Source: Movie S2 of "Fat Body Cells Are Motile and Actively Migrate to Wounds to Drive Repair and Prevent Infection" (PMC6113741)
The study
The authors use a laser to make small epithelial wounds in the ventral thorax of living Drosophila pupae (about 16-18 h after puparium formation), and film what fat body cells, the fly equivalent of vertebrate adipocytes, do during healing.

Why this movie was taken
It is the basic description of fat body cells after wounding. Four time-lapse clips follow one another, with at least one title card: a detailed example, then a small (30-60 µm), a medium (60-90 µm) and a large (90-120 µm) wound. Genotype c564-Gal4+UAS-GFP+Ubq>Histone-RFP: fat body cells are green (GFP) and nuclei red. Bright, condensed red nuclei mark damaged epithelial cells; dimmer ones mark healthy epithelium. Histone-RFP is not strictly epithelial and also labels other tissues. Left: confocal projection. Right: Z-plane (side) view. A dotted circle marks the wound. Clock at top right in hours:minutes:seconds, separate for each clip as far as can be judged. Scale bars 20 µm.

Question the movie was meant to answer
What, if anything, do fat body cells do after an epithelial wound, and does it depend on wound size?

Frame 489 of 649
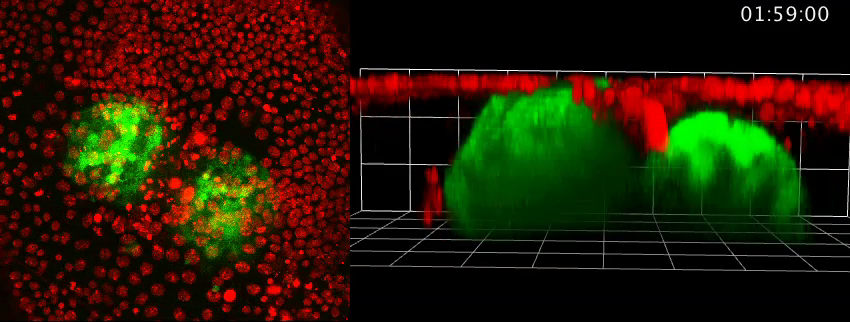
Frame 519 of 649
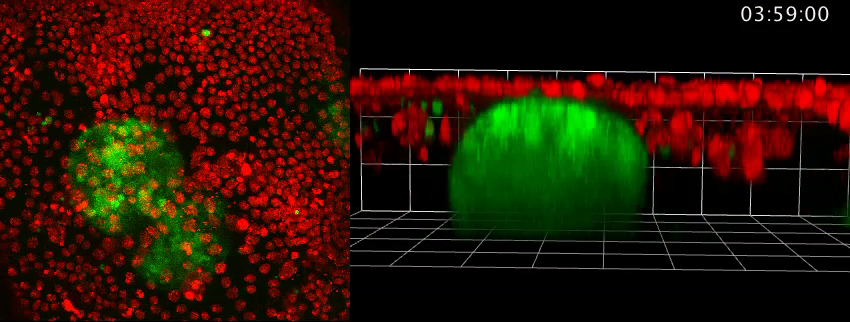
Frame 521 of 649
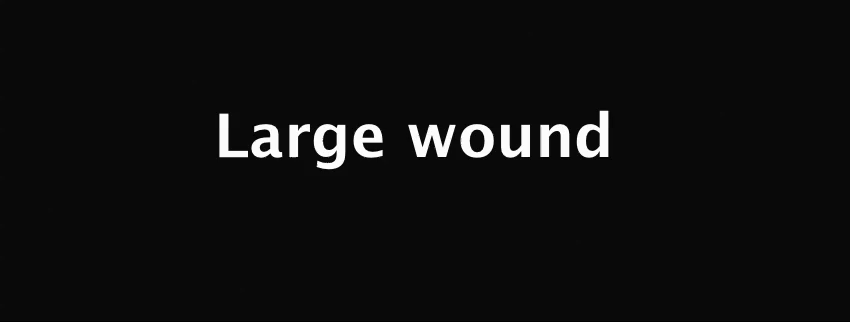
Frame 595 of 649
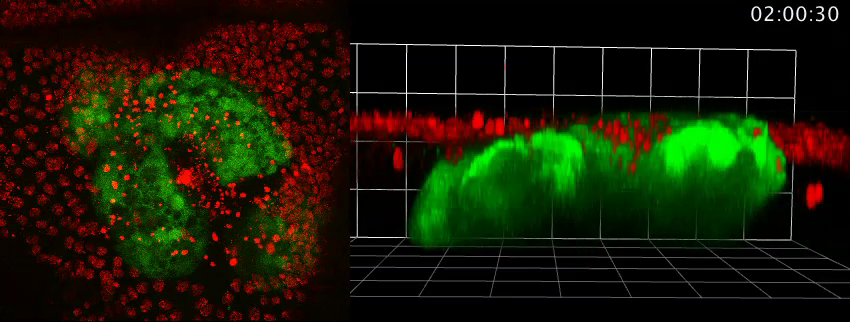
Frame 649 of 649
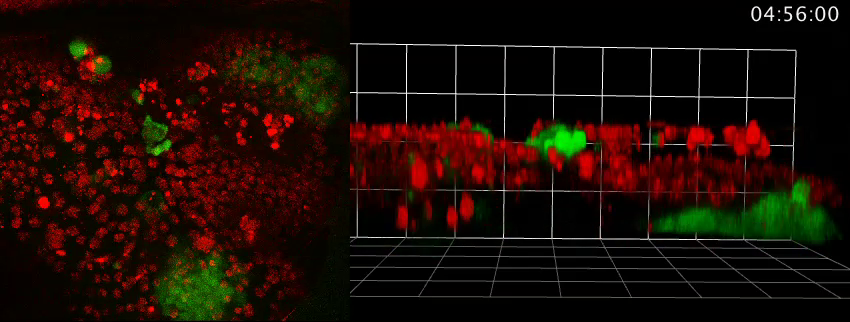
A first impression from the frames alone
Healed epithelium may have closed underneath the debris and torn fat body pieces, leaving them on the outer side like a scab. By 4:56 the GFP piece and RFP-bright clumps lie at the old wound level. A broader, dimmer RFP band lies below them, separated in places by a dark gap. If the dim band is healthy epithelium, the fat body fragments and debris are outside the body rather than in the sheet or in hemolymph. My notes said the pieces stay in the epithelium and may be carried by hemocytes; apical shedding is an alternative that would change their fate. A closing sheet could cut through the attached fat body contact and exclude its outer part. The main caveat is that a curved epithelium seen in perspective can also look like two layers.

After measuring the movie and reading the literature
Fat cells leave pieces at closing wounds
In two recordings of healing fly pupae, a fat cell that had plugged the wound left pieces of itself behind at skin level as it departed; in one of them bright dead-looking clumps also appear to lie above the healed skin, but whether the skin cut the pieces off was not tested.

The tests that would settle this are slices through each fragment with junction and cuticle labels, and they cannot be run on rendered movies. Position is therefore inferred, and the cause is untested.

A pupal wound lies under a nearly intact cuticle, so a cell pushing through the epithelial gap meets the cuticle and can spread over the epithelium. The authors report that fat body cells extend lamellipodia around and out of the wound margin, and their micrograph shows fat cell, hemocyte and debris directly beneath the cuticle. The question is what happens to that outer part at closure.

In the large-wound clip the fat cell cap lies slightly above the nuclei before closure in 11 of 11 readings at x 450-600. From about 3:38 it breaks into fingers and balls while the cell bodies leave. At 4:56 a GFP piece is level with the sheet, and at the right bright RFP clumps stand above a dim, nearly continuous band with a clear gap. The clumps match a cluster in the projection. So the first reader's observation is real.

The reading is less secure. Late GFP tops are no higher than the red tops, and red occupies most of the same level around the main piece, so this clip does not show that GFP pieces are above the sheet. For the clumps the case is better: the upper layer is broken into clumps without ordinary nuclei at their height. But the right side already bent downward, and a curved sheet in clip 1 also looks double. The clumps could be hemocytes carrying debris.

Movie S5 is the best support. Petals around the shrinking hole narrow to strands running to it, break off, and persist as two round bodies to the end, in a projection restricted to the epithelial layer. One side view has a disc at the top of the sheet and the cell below. Pinching by the closing edge fits, but tearing by the retreating cell fits nearly as well.

Counts: pieces left behind are clear in the large clip and in 1 of 5 other movies. The detailed example has only tiny specks, and the medium clip none seen. Clumps above the sheet occur in 1 of 3 informative clips; in the medium clip they lie below, as the paper's clearance model expects.

Closing under a plug is known in larvae, where most plug debris ends outside the new cuticle. What I did not find in print is a living fat cell plug leaving pieces behind. 'Outside' here would mean apical to the epithelium under the pupal cuticle, not outside the pupa.

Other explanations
1. Perspective view of one curved or furrowed sheet (about 35% for the two-layer look). For: the right side already bent down at frame 611, a dark trench crosses the projection, and clip 1's curved sheet gives a bright line over dim haze. Against: clip 1's upper line is continuous, while here it breaks into clumps without ordinary nuclei at their height at x>690.
2. Clumps are hemocytes carrying debris (about 50%, compatible with either position). For: lobed, moving, compacting clusters; hemocytes fill the gap in EM. No hemocyte marker here, so untested.
3. Pieces lie within or under the sheet and will be engulfed (about 35%). For: late GFP tops not above red, and red at the same level; the paper's debris model; medium-clip clumps under the sheet. Against: the S5 disc at the sheet top and overhang before closure.
4. Self-tearing: the retreating cell leaves retraction remnants with no cutting by the epithelium (about 50% as the cause). For: thin strands are also what retraction gives. Against: strands converge on the hole as it closes. Not separable here.
5. Small GFP bodies are c564-positive hemocytes or cuticle autofluorescence (about 15% for main pieces; quite possible for isolated spheres). Against: traced continuity with the fat cell.
6. Drift: the view sinks until about frame 620, then the left sheet is stable, so drift does not explain a late one-sided split.

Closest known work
Nearest: PMC479041 (opened, passages read), Galko and Krasnow 2004, larval puncture wounds: epidermis migrates along or through the plug and 'most of the wound plug debris ended up outside the new cuticle layer'. Same: epithelium closes under plug material. Differs: larva, breached cuticle, melanised scab, dead debris. What is left as new: a living fat cell plug losing pieces at the wound as it departs (2 recordings). PMC6113741 (source, opened in part): outward lamellipodia and seal reported, remnants not. PMC12148041 (opened by word search): fat cell swimming; returned passages describe no remnants. PMC13597085, PMC8728012, PMC6101747, PMC11519390: seen only as search openings, not opened.

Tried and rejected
Two-peak column test as sole evidence: rejected, because control clips also give two peaks. Patch tracking of sheet against clump: correlations often 0.2-0.6 and one patch jumped between matches, so no claim of relative sliding. Movie S9 side view: a bright disc at sheet level above a moving dome, but different marker and oblique view, not counted. Clip 1 specks: none in frames 21-57, 108 px over threshold at frame 187, 0-17 px from 213 to 267; present but tiny and not counted as a repeat.

